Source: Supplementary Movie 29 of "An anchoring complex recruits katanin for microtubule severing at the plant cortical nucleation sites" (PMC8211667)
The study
The authors film microtubules under the surface of living Arabidopsis thaliana cells. New microtubules often start on the side of existing ones, and microtubules also cross over each other. Katanin is an enzyme already known to cut microtubules at both kinds of site. The authors ask where the proteins Msd1 and Wdr8 sit, and what they do there, using live imaging and mutants.

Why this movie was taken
It follows Msd1a at a microtubule crossover in a cotyledon pavement cell with wild-type background. Magenta is Msd1a-GFP; green is mCherry-TUB6 (a tubulin), which labels microtubules. Single panel, confocal time-lapse, one frame every 2 s, printed clock from -24 s to 162 s; the authors set zero to an event in the film. Open and closed white arrowheads mark absence and presence of an Msd1a particle; other arrows, if present, mark microtubule ends. Scale bar 2 µm (from the matching figure).

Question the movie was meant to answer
Where and when is Msd1a seen relative to microtubules and their crossovers, and what happens to the microtubules there?

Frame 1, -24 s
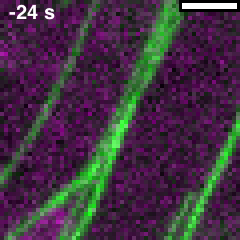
This is the cortical microtubule array, a thin layer of polymers held against the plasma membrane of a cotyledon pavement cell. The array guides cellulose deposition and so helps shape the cell. Plant cells have no centrosome, so γ-tubulin complexes start most new microtubules on the sides of existing ones, as branches or in parallel. Growing plus ends then run into neighbours and bundle, stop or cross over. Katanin is known to free daughters from nucleation sites and to cut at crossovers. In fungi and animals, Msd1 and Wdr8 relatives work together at microtubule minus ends and organizing centres, so Msd1a could mark either minus ends or cutting sites here. The test is whether it arrives before a microtubule changes at the crossover.

Just before the reference event, mCherry-TUB6 shows a mostly co-aligned array. A broad central tract, probably several microtubules bundled together, separates at one end into diverging strands, while a fainter flanking strand is probably a single microtubule. No steep crossover is obvious yet. Msd1a-GFP is mostly diffuse and grainy, with a slightly stronger haze between the diverging strands but no discrete particle on the central tract. Msd1a therefore does not coat microtubule sides, and bundling alone has not visibly recruited it.

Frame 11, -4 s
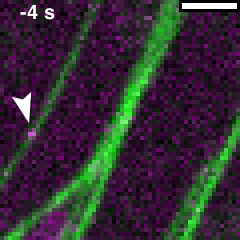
Msd1a has now docked on the side of a microtubule before any crossover exists there. A discrete Msd1a-GFP spot appears on the faint flanking strand at about -10 s, stays in place and is clearest at -4 s, so it is more than the grainy background. Because it holds position, Msd1a is probably anchored to the lattice rather than riding a growing tip or a motor. The mCherry-TUB6 strand remains continuous, with no break, branch or crossing microtubule, so recruitment here does not need a crossover and has not been followed by visible cutting.

In other work, γ-tubulin complexes bind existing microtubules seconds before starting daughters, so this may be a nucleation complex carrying Msd1a. A hidden minus end within the strand is an alternative; a branch emerging from the spot would favour nucleation.

Elsewhere, a short microtubule beside the other flanking strand lengthens by roughly 1 µm in 20 s, consistent with plus-end growth.

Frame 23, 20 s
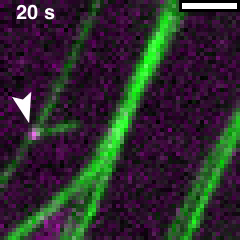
The docked Msd1a has turned out to mark a nucleation site: a daughter microtubule is growing from it. A faint mCherry-TUB6 stub rises above background at the spot by 2 s, then lengthens steadily to roughly 1.7 µm by 20 s, near 4 µm/min, at about 50° to the mother. In other work, γ-tubulin complexes on cortical microtubules launch branches at similar angles. Msd1a-GFP grows somewhat brighter at the branch base as the daughter elongates and never follows the tip, so it marks the daughter's minus end, probably within the nucleation complex. Its arrival about 10 s before the branch favours nucleation over the hidden-minus-end alternative.

Mother and daughter remain joined, so no severing has visibly occurred. The daughter's plus end is heading for the central tract, about 1 µm away, where a crossover could form.

Within that tract, a brighter mCherry-TUB6 stretch advances about 2.5 µm, probably another microtubule growing along the bundle, without an Msd1a spot at its front.

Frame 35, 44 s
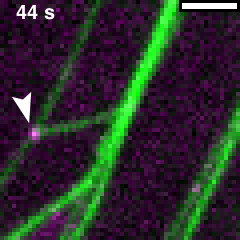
The daughter's plus end has reached the central tract, while its minus end stays at the nucleation site with Msd1a. The mCherry-TUB6 daughter lengthens by roughly another 1 µm and meets the tract at about 36-40 s. That is somewhat slower than its first growth, but within the normal variation of a growing plus end.

Its far end now bends slightly toward the tract's axis, and nothing emerges on the other side. In other work on cortical arrays, shallow encounters tend to zip microtubules into bundles, while steeper ones lead to crossover or shrinkage. This contact, near 50°, could go either way, and the bright tract could hide a tip that has joined it or is partway across.

Msd1a-GFP remains fixed at the branch base for the whole interval, with no spot at the new contact. This strengthens the minus-end reading: plus-end contact alone has not recruited Msd1a. Mother and daughter are still joined, so no severing is visible at either site.

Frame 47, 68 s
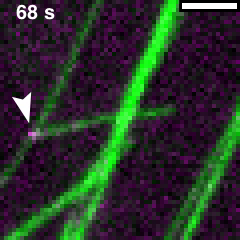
The daughter microtubule has crossed the central tract instead of zippering into it, creating a true crossover. Its mCherry-TUB6 tip is hidden for some seconds after contact, emerges as a small bump at about 56 s, and by 68 s extends about 1.3 µm beyond the tract. Growth from 60 to 68 s averages about 6 µm/min, at least as fast as before contact, so the plus end was probably delayed by the obstacle but did not undergo lasting catastrophe. The earlier bend has largely straightened, suggesting that it was not the start of bundling.

Msd1a-GFP persists at the branch base, now over 5 µm from the tip, with no lasting spot at the new crossover. Crossing has therefore not yet recruited detectable Msd1a, and the protein still tracks the minus end. The daughter looks continuous on both sides, so katanin has not visibly cut at the base or crossover. In other work, crossover cutting usually follows a delay, so the crossover may simply be too young.

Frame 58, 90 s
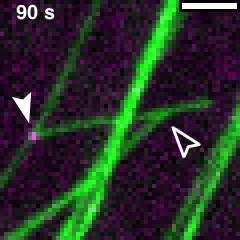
A second microtubule has grown out of the central tract and run into the daughter, making a new junction just beyond the first crossover. Its mCherry-TUB6 tip leaves the tract's flank at about 68 s and reaches the daughter by about 80 s, roughly 6 µm/min. No Msd1a spot marks where it emerges, so it is probably a microtubule leaving the bundle rather than a new Msd1a-marked branch, though its origin is hidden. They meet at about 35°, shallow enough to permit zippering; the brighter stretch past contact fits short overlap, but crossing is also possible.

The open arrowhead marks this junction as lacking Msd1a, so it is probably the crossover being followed. The daughter's plus end still grows, adding about 1.3 µm, while Msd1a-GFP stays at its base. Mother and daughter remain joined, and no cut is visible at either contact.

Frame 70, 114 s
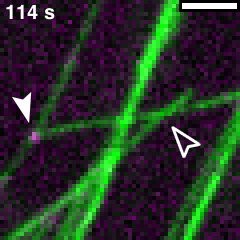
The second microtubule has now crossed the daughter, turning the junction at the open arrowhead into a true crossover. For over 20 s after contact its plus end follows the daughter: the bright mCherry-TUB6 overlap lengthens by about 1 µm, more slowly than free growth. At about 106 s the tip diverges, and it reaches nearly 1 µm beyond by 114 s. Brief alignment thus gave way to crossing.

The central tract, meanwhile, has abruptly lost polymer. Its tubulin dims in a diverging strand at 110 s, then up to the daughter's crossing at 112 s, then to about 1.7 µm past it at 114 s. At least one bundled microtubule has probably depolymerized; neighbouring microtubules do not dim, so a focus change is unlikely. An oppositely oriented plus end undergoing catastrophe could do this, and a cut hidden in the bundle is possible.

Msd1a-GFP remains at the daughter's base. A spot as bright as the base appears at the tract crossing at 110 s, just as the loss becomes visible, but lasts one frame, so it may be coincidental. Weaker flashes at the new junction near 94 and 100 s do not persist either. The daughter grows on to the neighbouring bundle and stays joined to its mother, with no visible cut.

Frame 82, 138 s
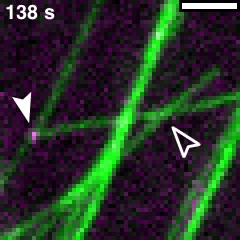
The crossover stays intact as the second microtubule grows on past it. Its mCherry-TUB6 tip adds about 1 µm by 130 s, near 4 µm/min, then barely moves through 138 s, probably a brief plus-end pause because it does not retreat. The daughter's tubulin past the crossover stays steady and continuous, so neither microtubule has visibly been cut there.

Msd1a-GFP may brighten faintly at the crossover near 122-126 s, but no particle remains by 130 s. Faint signal also comes and goes at the daughter's crossing of the tract at 130-138 s. At the daughter's base it persists as a compact spot, now more than two minutes after the branch appeared, with mother and daughter still joined. Neither Msd1a presence at this base nor crossing alone has led promptly to visible severing.

The central tract is beginning to rebuild the stretch that dimmed at 110-114 s. A brighter mCherry-TUB6 stretch advances about 2 µm from one diverging strand into the tract, and another front passes the tract crossing at about 130 s, both at a pace typical of plus ends. These are probably microtubules growing along the bundle, without a clear Msd1a spot at their fronts.

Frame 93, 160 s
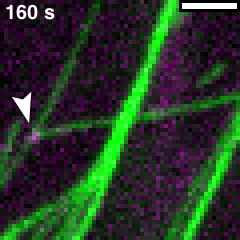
The second microtubule has been severed at its crossover with the daughter, without a detectable Msd1a particle there. It is still continuous at 148 s. At 150 s a gap opens in the overlap, while mCherry-TUB6 remains on both sides. By 154 s the tract-side piece is gone, at 20 µm/min or faster, as expected of a newly exposed plus end. The fragment's rear recedes nearly 1 µm by 154 s and then holds, so its new minus end probably shrank briefly before stabilizing. Its original tip survives, which argues against ordinary catastrophe. Katanin is the likely cutter, though it is not labelled here.

The daughter stays continuous, so only the later arrival was lost; in other cortical arrays the crossing microtubule is cut rather than the crossed one (PMC10095862). The break comes roughly 45 s after visible crossing.

Msd1a-GFP remains at the daughter's base, still joined to its mother. It also flashes at the daughter's crossing of the tract at 152-154 s, near base brightness, and fades. Detectable Msd1a thus stably marks the nucleation site and minus end, and its stable accumulation was not needed for this cut. A new microtubule strand also becomes visible alongside the mother near the base from about 144 s.

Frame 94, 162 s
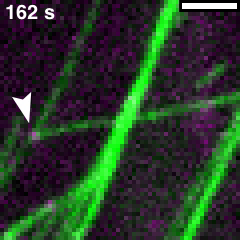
The array did not visibly change in these last 2 s, so the cut microtubule's detached fragment is not collapsing rapidly. It keeps about the same 1.3 µm length. Its original plus end could add only about 0.2 µm in this time, too little to judge whether it is growing. In other work, minus ends exposed by cutting are often fairly stable, while exposed plus ends shrink fast, which fits the earlier loss of the tract-side piece.

The daughter remains continuous through the crossover and joined to its mother, with compact Msd1a-GFP still at its base, about 160 s after it began to grow. The diffuse Msd1a-GFP haze shifts beneath the daughter without becoming a particle, probably a mobile cytoplasmic pool. A speck on a diverging strand appears in this frame only and cannot be called recruitment.

In this one example, Msd1a arrives before nucleation and stays at the minus end, while the crossover is cut without a stable Msd1a particle. Whether Msd1a helps katanin release daughters cannot be judged, because this one was never released.

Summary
In this acentrosomal cortical array, new microtubules arise on existing ones, and cutting and shrinkage then edit the network. Msd1a-GFP docked on a microtubule side at about -10 s. A daughter emerged there by about 2 s and grew at roughly 50°, near 4 µm/min. Msd1a stayed at its base while its plus end reached the central tract at 36-40 s and emerged beyond it at about 56 s.

A second microtubule left the tract at about 68 s, met the daughter at about 80 s, followed it for about 1 µm and had visibly crossed it by about 106 s. At 110-114 s the tract itself abruptly lost polymer on both sides of the daughter's crossing, then began to refill. At 150 s the second microtubule broke at its crossover with the daughter. This was probably katanin severing; the tract-side piece was gone by 154 s, leaving a detached distal fragment. The daughter survived, still apparently joined to its mother at 162 s. One region thus shows both a persistent, Msd1a-marked minus end and removal of a crossing microtubule.

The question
This movie answers partly. Msd1a appears on a microtubule side before a branch emerges (-10 to 2 s), then remains at the daughter's minus end through 162 s, as the 20, 90, 138 and 162 s frames show. It forms no stable particle at the crossover with the second microtubule at 90 or 138 s, or through the cut at 148-154 s. Flashes there near 94, 100 and 122-126 s do not persist. Brighter flashes at the daughter's crossing of the tract, at 110 and 152-154 s, are equally brief. The crossing microtubule is nevertheless severed, so stable Msd1a accumulation was unnecessary in this case. Katanin is unlabelled, weak or brief Msd1a could be missed, and this is one event. Msd1a's role in daughter release remains untested here.

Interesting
1. The daughter remains apparently attached for about 160 s despite persistent Msd1a, whereas in the study's Movie 1 a daughter has detached and its Msd1a spot has gone by 130 s. Msd1a presence may not be sufficient for prompt release, or a cut daughter may simply have stayed in place. Confidence is moderate. Labelled katanin and γ-tubulin complexes, with release times across many branches, would test this.

2. The tract loses polymer across the daughter's crossing at 110-114 s, and a one-frame Msd1a spot appears at that crossing at 110 s. The loss is first seen in a diverging strand, which favours rapid shrinkage of an oppositely oriented microtubule; a cut hidden in the bundle remains possible. The loss is clear, but its cause and any link to Msd1a are not: a similar flash at 152-154 s brings no comparable loss. Labelled katanin and plus-end proteins, filmed faster, would separate these.

3. The fragment's rear end recedes nearly 1 µm between 150 and 154 s, then holds through 162 s. The new minus end probably shrank briefly before stabilizing, although a second cut is not excluded. Confidence is moderate. Faster imaging with labelled katanin and minus-end proteins such as SPR2 would test this.

